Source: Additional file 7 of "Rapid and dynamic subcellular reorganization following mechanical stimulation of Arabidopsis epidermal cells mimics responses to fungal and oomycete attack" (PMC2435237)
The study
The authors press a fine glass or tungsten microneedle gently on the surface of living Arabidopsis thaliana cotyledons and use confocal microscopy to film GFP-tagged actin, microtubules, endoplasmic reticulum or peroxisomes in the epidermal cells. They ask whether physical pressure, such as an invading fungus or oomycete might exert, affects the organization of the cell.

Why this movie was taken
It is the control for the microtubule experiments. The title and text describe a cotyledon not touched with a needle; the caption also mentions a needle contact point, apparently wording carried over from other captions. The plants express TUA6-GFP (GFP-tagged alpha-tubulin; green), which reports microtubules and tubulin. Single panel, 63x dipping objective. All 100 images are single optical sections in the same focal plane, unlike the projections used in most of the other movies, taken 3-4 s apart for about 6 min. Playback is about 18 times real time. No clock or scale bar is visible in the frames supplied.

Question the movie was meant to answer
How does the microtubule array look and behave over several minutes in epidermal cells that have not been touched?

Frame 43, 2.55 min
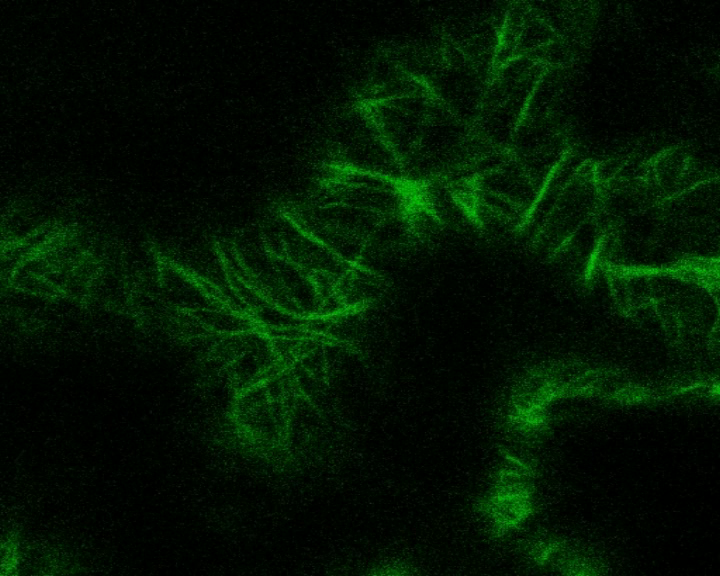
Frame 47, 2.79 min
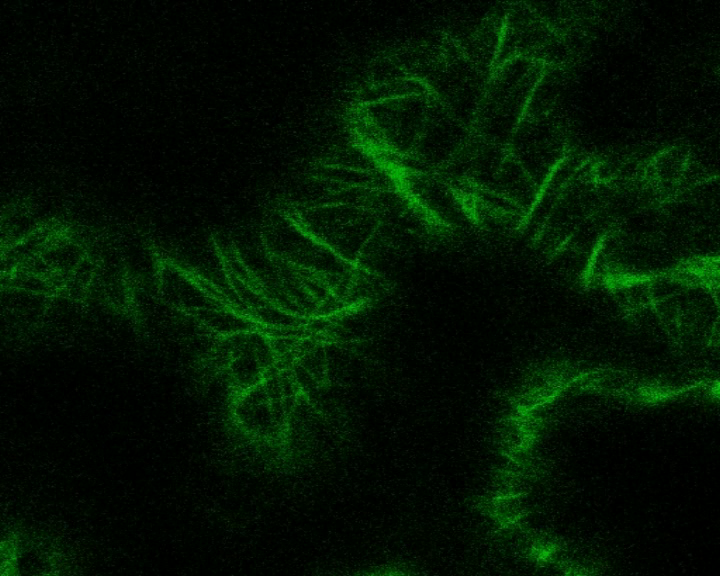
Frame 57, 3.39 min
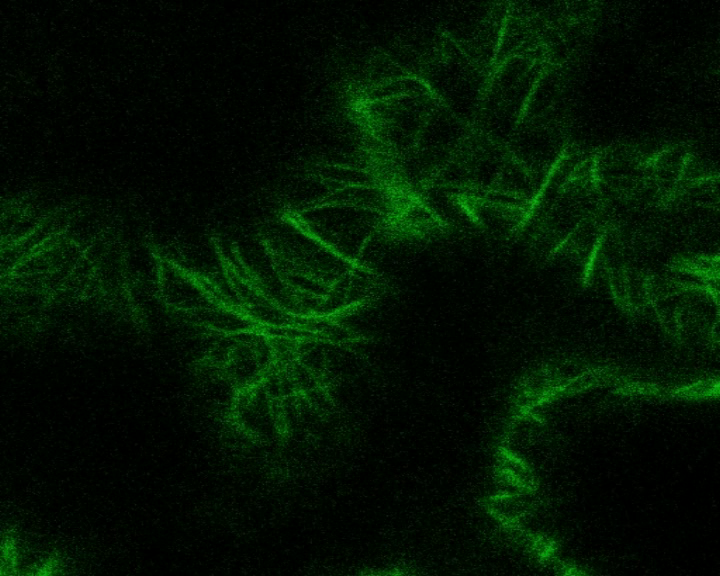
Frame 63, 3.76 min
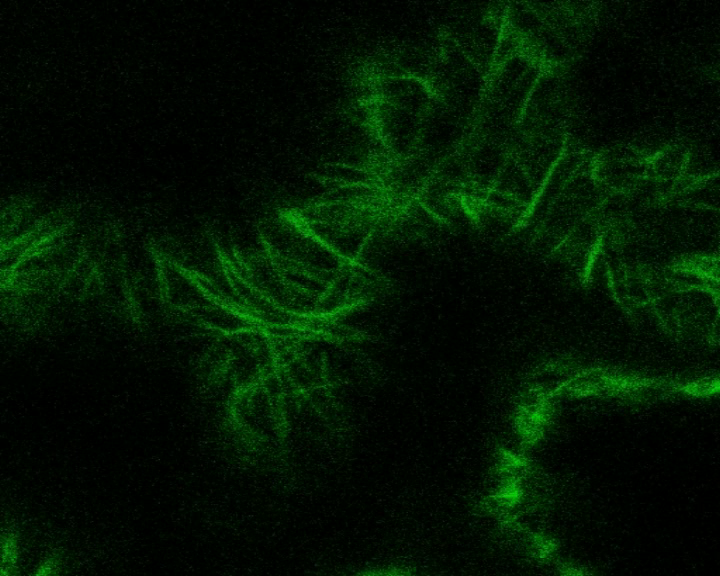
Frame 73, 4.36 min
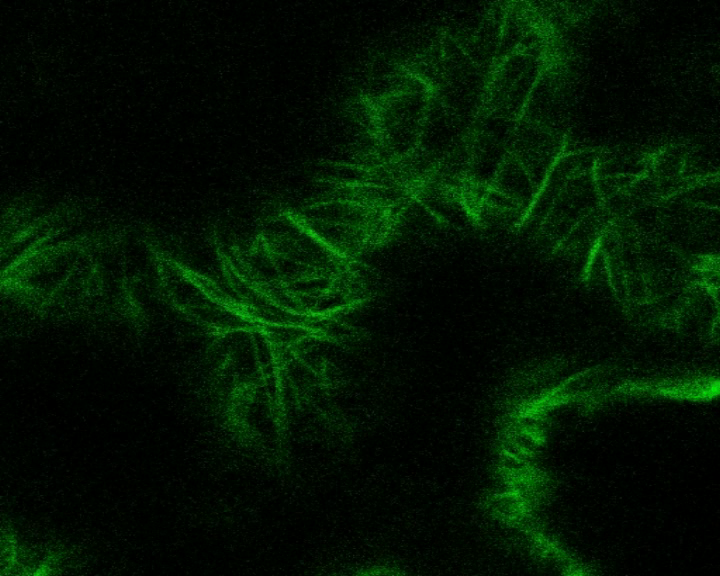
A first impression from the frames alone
A margin-parallel band of filaments is built across a lobe's base. Seen: two fine parallel filaments become clear here between about 2.6 and 3.4 min, and by 5.5-6.0 min a longer, nearly continuous band of fine lines runs across the whole base of the lobe, reaching beyond the descending filament's foot. The curved set across the neck of the lower-facing lobe also becomes more conspicuous while that lobe's mesh thins. Established: pavement-cell necks and indentations tend to carry transverse cortical microtubules, under ROP/RIC1 and katanin control. Inference: we may be watching neck bands strengthen filament by filament within minutes, a directional trend that my notes filed as ordinary turnover. Streaming haze could supply part of the band.

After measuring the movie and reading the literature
Lobe-base microtubule band comes and goes, not steadily built
In one untouched leaf cell, microtubules did come to lie across the base of a lobe, but part of the first set faded before a second set grew in, which fits ordinary filament turnover better than the steady building of a reinforcing belt.

The first reader saw fine microtubules accumulate along the concave margin at a lobe's base and suggested that a neck band was being built filament by filament. The proper tests, z-stacks of many untouched cells, cannot be run here: there is one untouched movie with one such lobe base.

The filaments are real. After correcting an 8-pixel drift, two fine lines are visible from about frame 45 and a longer line crosses the base at frames 91-100.

Their history is not steady building. I filtered for lines along the margin. In the first set's box the signal rose from about 4 to 17, fell to 5.6 by frame 81, then rose to 14.7. I repeated this in five wider segments. Two emptied together by frame 81 and refilled; the right-hand one fell from 17.0 to 3.6 and came back to 15.8. A third dipped at another time and was present while the right side was empty, so the replacement was partial. An earlier parallel pair in the same lobe also faded. The last step was two ends advancing from opposite sides and meeting near frame 93. Growth is the natural reading, but sliding or entry into focus was not excluded.

The gain is not exceptional for this cell: 3.3% of tile-orientations match it, and of 60 separate tiles 16 gained filament signal, 21 lost it and 23 stayed level.

The lower lobe is the better case for the reader. Its neck signal rose fairly steadily by 40% while the tip lost about a fifth, near the top of same-size windows, though only about six are independent. A focal tilt may contribute, since a wall strip shifts after about frame 70, but much of the rise came before that. It is one neck. In needle-touched S5, none of three necks gained order; in S6, signal rose without consistent ordering.

Diffuse streaming tubulin crosses the area and overlaps the final band, but the first set stays sharp after the haze has left.

The source paper reports parallel arrays in necks and describes stable cortical microtubules here, with strands sweeping beneath; it does not describe this band. The nearest paper shows neck alignment maintained over hours, and others show continuous turnover.

My conclusion is ordinary turnover, about 70% likely for this one band. The cause is untested, and rapid neck strengthening is not supported, though not excluded for the lower neck.

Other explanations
1. Directional strengthening of necks within minutes (reader's idea), about 0.12. For: lower-neck ridge +40%, near top of same-size windows; left band segment retained. Against: the right segments emptied; 0 of 3 S5 necks gained order; one neck only.
2. Focus or tilt change, about 0.25 as main cause of the lower-lobe contrast, about 0.1 for the band. For: single optical section; 8 px drift; after about frame 70 the lower-right wall strip shifts (388 to 378; 514 to 519 px) and the lobe tip's relative-threshold edge recedes 457 to 423. In S6 ridge rises without a consistent order gain, so ridge can rise for general reasons. Against: the tip's fixed-threshold edge is steady (466-480), sharpness is constant (3.21 to 3.16), and the neck had already risen from 17.6 to 20.7 by frames 51-60, before the wall shift.
3. Streaming haze as the whole band, about 0.07. For: diffuse masses cross at frames ~25-50 and touch the right end at ~82-100, overlapping the final band. Against: the first set stays sharp at frames 51-72 after haze has left its site. Soluble signal was not subtracted.

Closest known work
Nearest: PMC3985187 (passages opened). Arrays are more aligned in indenting necks (0.40) than lobes (0.20), and this is maintained over 3 h; stress and katanin implicated. Same cell type; it shows maintenance, not minute-scale build-up.
PMC3042916 (opened): indentation bundles persist for days while the nearby outer-face array reorganizes.
PMC4715342 (opened): continuous microtubule dynamics in cotyledon and leaf epidermis; about 87% of catastrophes follow encounters; flat central areas, not lobe bases.
PMC5443160 (opened): Arabidopsis petiole/cotyledon cells; plus ends grow 7.41 and shrink 18.7 um/min. No neck time course.
PMC4389349 (opened): review of ROP6-RIC1-katanin ordering.
Left as new: only one cell's minute-scale example of turnover at a lobe base, plus an untested rise in one neck.

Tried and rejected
Whole-window ridge and horizontal fraction were blunt (band fraction 0.23 to 0.30, noisy). The first oriented-filter run failed for memory. Bleaching, saturation and splicing were rejected; drift corrected. My first claim that the first set was wholly replaced did not survive wider boxes: 2 of 5 segments emptied together, and the left part persisted. Band coverage as a trend was not monotonic. End speeds could not be converted without a scale. S6 windows were measured but are not clean necks. Searches for a minute-scale neck build-up found none; open titles and abstracts only.

